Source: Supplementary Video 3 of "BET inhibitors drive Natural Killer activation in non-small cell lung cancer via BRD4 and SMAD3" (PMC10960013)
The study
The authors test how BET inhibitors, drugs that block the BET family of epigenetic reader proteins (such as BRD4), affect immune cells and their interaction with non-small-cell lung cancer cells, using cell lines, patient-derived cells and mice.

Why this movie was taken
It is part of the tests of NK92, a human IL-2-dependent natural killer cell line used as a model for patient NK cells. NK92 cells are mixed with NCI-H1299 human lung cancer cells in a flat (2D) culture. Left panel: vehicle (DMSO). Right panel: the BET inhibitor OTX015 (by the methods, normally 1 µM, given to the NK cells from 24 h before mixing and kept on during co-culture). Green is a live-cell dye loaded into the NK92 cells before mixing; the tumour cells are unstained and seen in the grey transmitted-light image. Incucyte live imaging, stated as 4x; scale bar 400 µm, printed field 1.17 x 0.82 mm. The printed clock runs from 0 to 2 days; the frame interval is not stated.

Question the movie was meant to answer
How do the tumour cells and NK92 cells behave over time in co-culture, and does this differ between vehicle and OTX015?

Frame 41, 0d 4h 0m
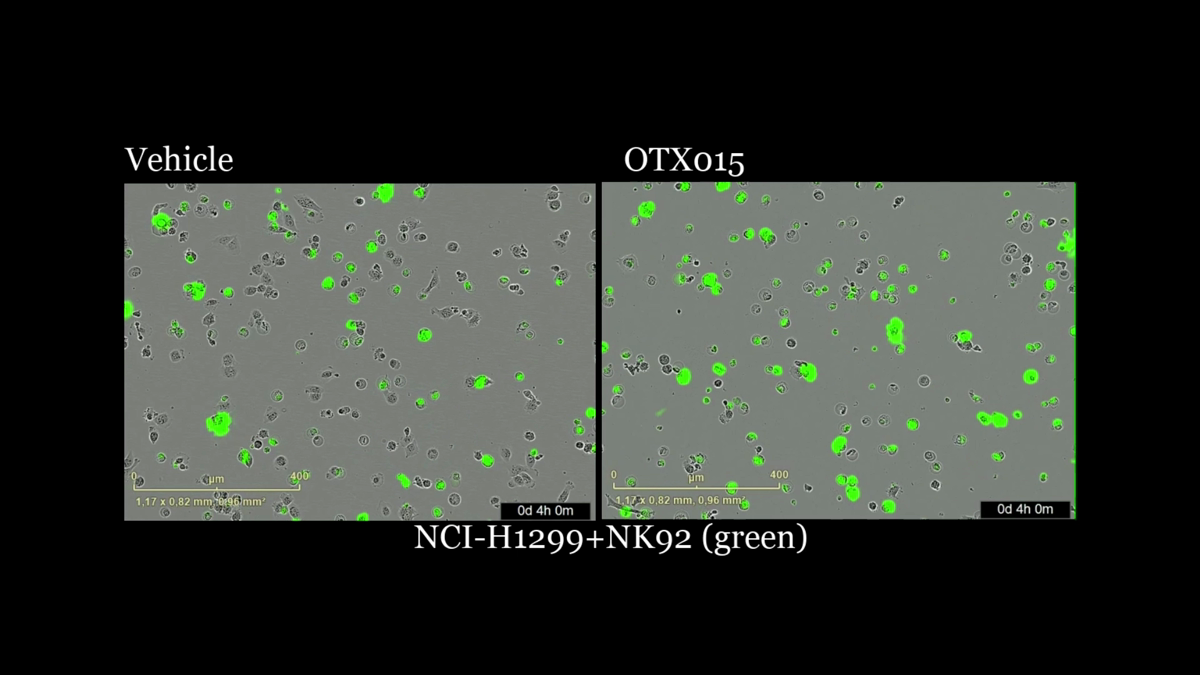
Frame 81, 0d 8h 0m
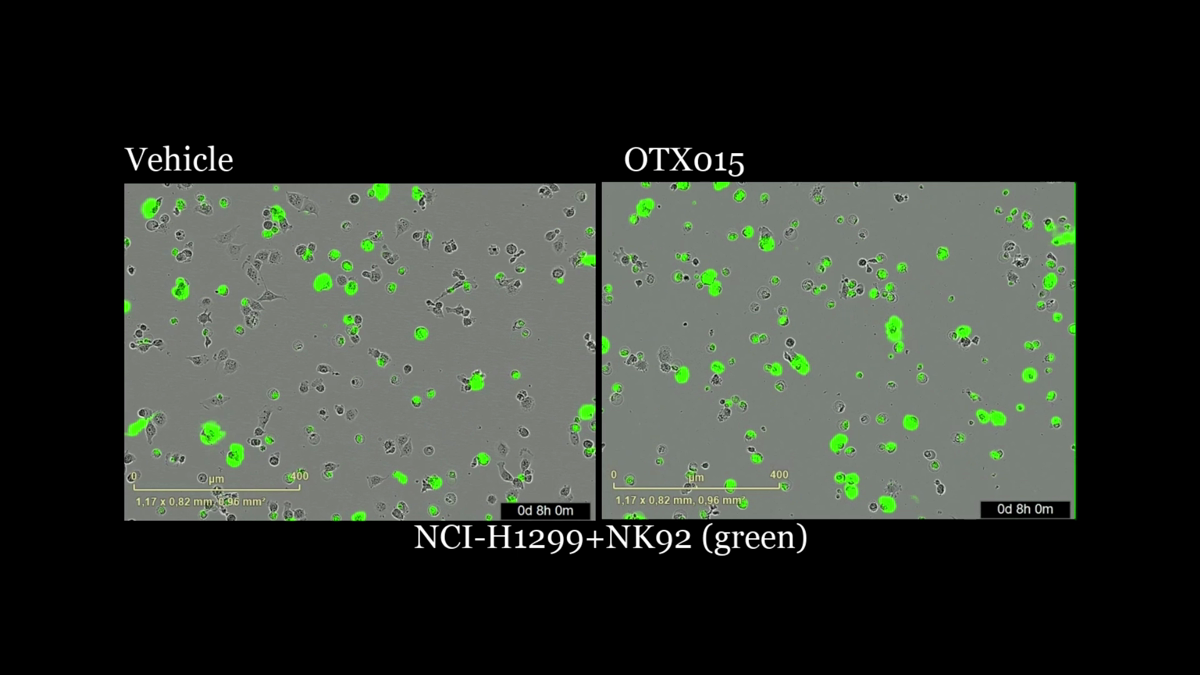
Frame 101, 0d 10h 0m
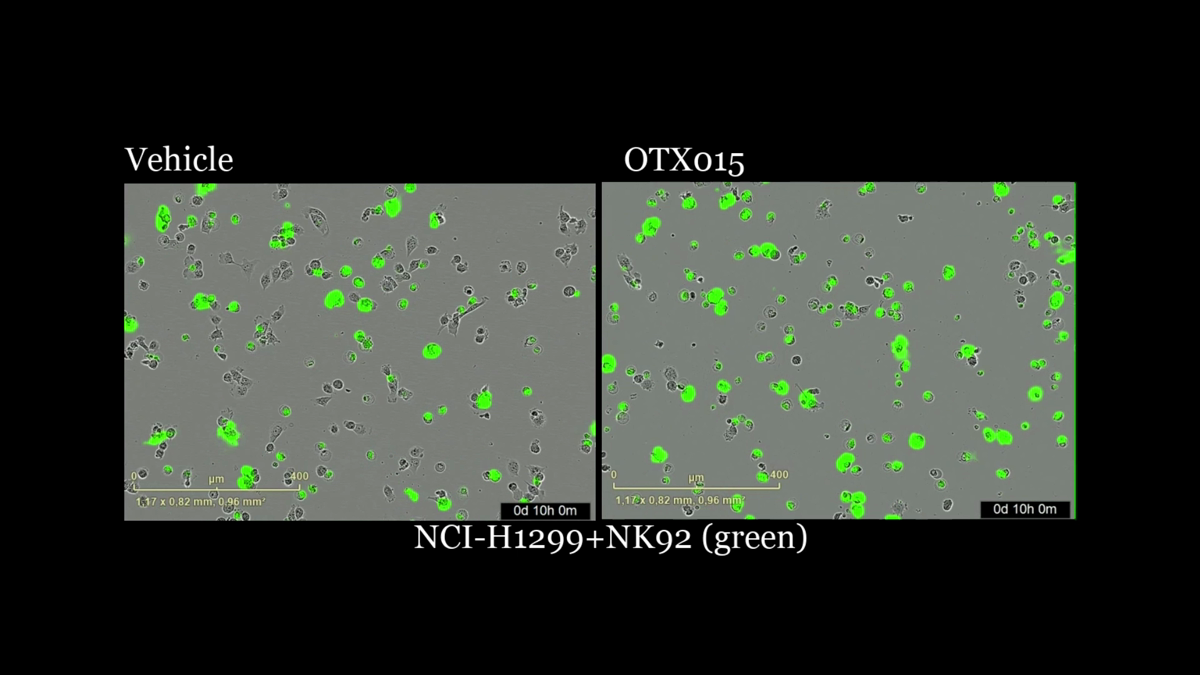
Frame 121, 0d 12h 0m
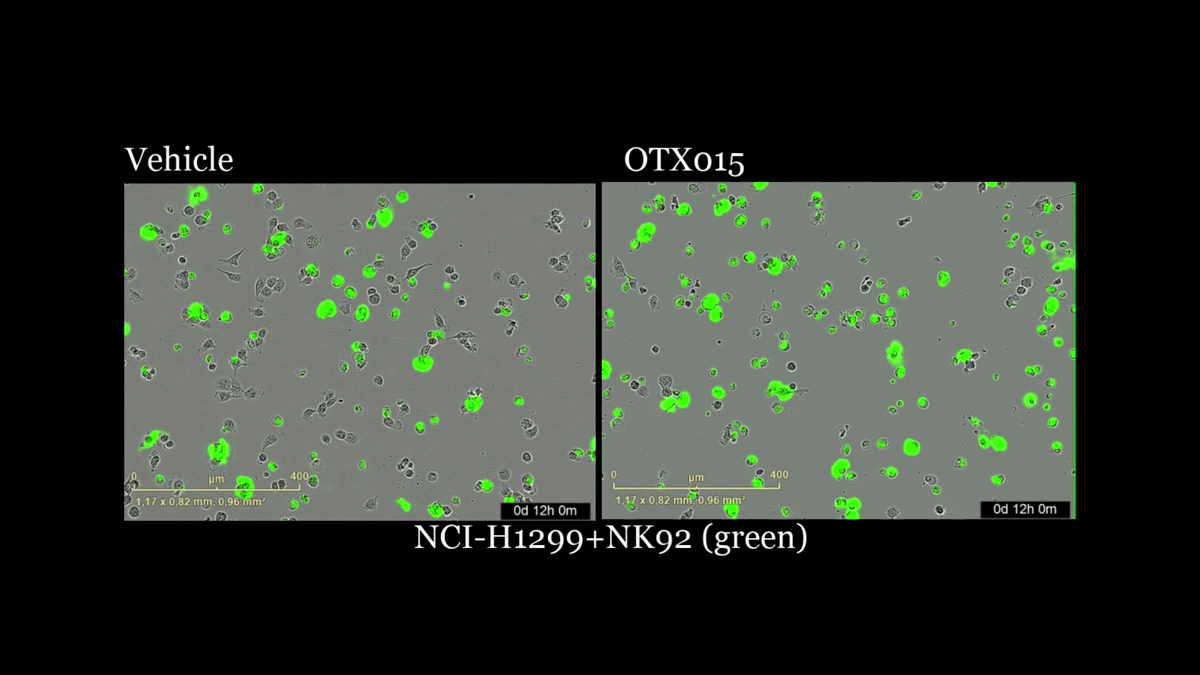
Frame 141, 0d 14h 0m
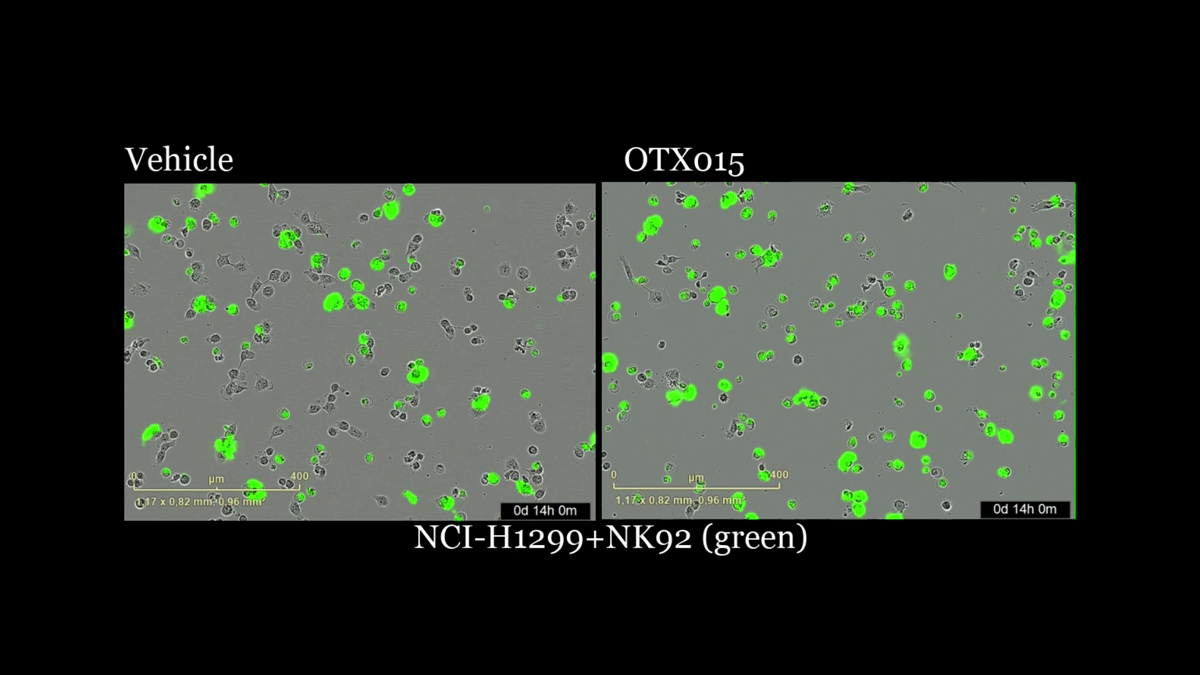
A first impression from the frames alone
The dye behaves like a dead-cell stain: unstained cells gain it in place and hold it for up to about 40 h. Seen: many round cells with no dye at 0 h become dye-positive without moving by 2-8 h, often as a condensed body inside a pale balloon. Many of the same bodies, including touching pairs, are still bright in the same arrangement at 48 h, while spread tumour cells in vehicle stay clear. Established: an intact-cell dye loaded into NK92 cells beforehand should dilute or leak, not accumulate in unloaded cells, and a free dye should wash out of a permeable corpse. Inference: the signal is taken up when membranes fail and then binds protein or nucleic acid, either as dye released by NK92 cells or as another green reagent. Dye-positive cells in OTX015 would then be largely a record of death and not an NK count. Residual dye hydrolysed by live cells is an alternative, but it fits poorly with the clear spread cells.

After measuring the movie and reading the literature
Green "NK-cell" dye also appears in dead-looking cells
In one drug-treated field, 40 of 84 round cells that began without the green killer-cell label slowly turned green where they lay and kept it for at least 16 hours, many looking dead, so green there is not a simple count of killer cells.

No death or tumour label is shown, so cell death and identity are judged from shape and stillness only, and the dye's source cannot be tested. The effect also did not clearly repeat in the two other movies where single cells can be judged.

What is seen is firm. In the OTX015 field, 40 of 84 round cells that began without dye turned green by 16 h and held it at the same place for at least 16 h, against 7% of random places; 25 of the 40 places were still green at 48 h. In vehicle it was 20 of 125, against 5%, and 9 of 20 at 48 h. Fourteen OTX015 cells and 35 vehicle cells never turned green. The rise is gradual: 1 of 40 and 1 of 20 were step-like, while the same measure finds steps in 10 of 20 and 28 of 44 brief signals, as passing cells should give. Strips show condensed bodies in pale balloons filling with green, and pairs still together at 48 h, while spread vehicle cells stay clear.

The first reader's wider claim, that green in OTX015 is largely a record of death, goes too far. Lasting gainers lie on 34 of 83 green objects at 16 h in OTX015 and 19 of 68 in vehicle. Spread cells carry green patches, and isolated green objects in vehicle stay in place for 8 h in only 43% of cases, against 72% in OTX015. Green here is a mixture of loaded cells and dead-looking cells that gained it.

For the cause, the methods name both a tracking dye for NK cells and a green death dye for the medium, without placing the second in this film. The death dye fits rising total green, brightening of bodies already green, and no benefit of closeness to green cells. The slow rise, and ghosts clear for 12-24 h, speak against it and fit dye released by NK cells better. Clear corpses in Video 1 speak against release. I give about 45 and 30%; poorly loaded NK92 cells are not excluded.

The paper does not report this. Suppl. Fig. 4, cited with the video, shows an intended green death signal only with red NK92 in spheroids; Figs 1, 2, 5 and Suppl. Fig. 7 plot confluence, volume or red signal. Tracking dye spreading to other cells and lingering in dead ones is known for DiI. What remains is a caution with counts: green area in this film is not an NK count. Adding medium from dyed NK92 cells to killed H1299 cells, without Cytotox Green, would decide the source.

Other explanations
1. NK92 cells arriving on, entering or covering target cells. Explains many brief signals (step-like 28/44 vehicle, 10/20 OTX015) but only 1/20 and 1/40 held ones. Slow engulfment or repeated small transfer could still look graded. As main cause of held gain about 10%.

2. Poorly loaded NK92 cells that die or come into focus. Gainers are as large or slightly larger than non-gainers (median Hough radius 5 vs 4 px OTX015; 5 vs 5 vehicle). Size is a weak test and no tumour label exists: about 10%, not excluded.

3. Leftover dye ester hydrolysed by live tumour cells. Spread cells should stain evenly and mostly stay clear. Under 3%.

4. Drift, focus or display. Background is constant per panel, random places give 5-7%. Excluded as cause, though clipping limits amounts.

5. Green means death only. Against: spread or elongated cells carry green patches at 22-36 h, and over half the vehicle isolated green objects leave their place within 8 h.

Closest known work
Nearest: PMC10353338 (opened): DiI moves from labelled to unlabelled cells and stays in dead cells, so tracking dye overestimates tumour. Same: a tracking label does not equal living labelled cells. Differs: lipophilic dye, zebrafish, no time course of single corpses gaining label. 
PMC8034728 (opened): green caspase reporter in the medium of lung cancer/CTL co-cultures; same appearance, but intended. 
PMC3691166 (opened): tracker plus propidium iodide separates dead targets from effectors; the control missing here. 
PMC10960013 Suppl. Fig. 4F: intended Cytotox Green rise. 
Left as new: only the single-cell counts and timing in this movie (40/84, 20/125), with cause open. No report on Cytolight Rapid in corpses was found in 8 searches of open literature.

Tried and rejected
Component tracking and the first registration failed because fixed overlays set the drift; replaced. 
Donor tests (closeness, fading of still green bodies) gave no support for release, but n = 8 and 13 and display is clipped. 
The claim that OTX015 green is largely a record of death was narrowed after counting: 34/83 objects at 16 h. 
The loose hold measure differs strongly between fields (median 42 h OTX015, 5 h vehicle). 
Expected NK number argument dropped: local density unknown, and all cells are round at 0 h although seeding is stated as the day before. 
No drug effect claimed: one field per arm, and OTX015 starts greener.

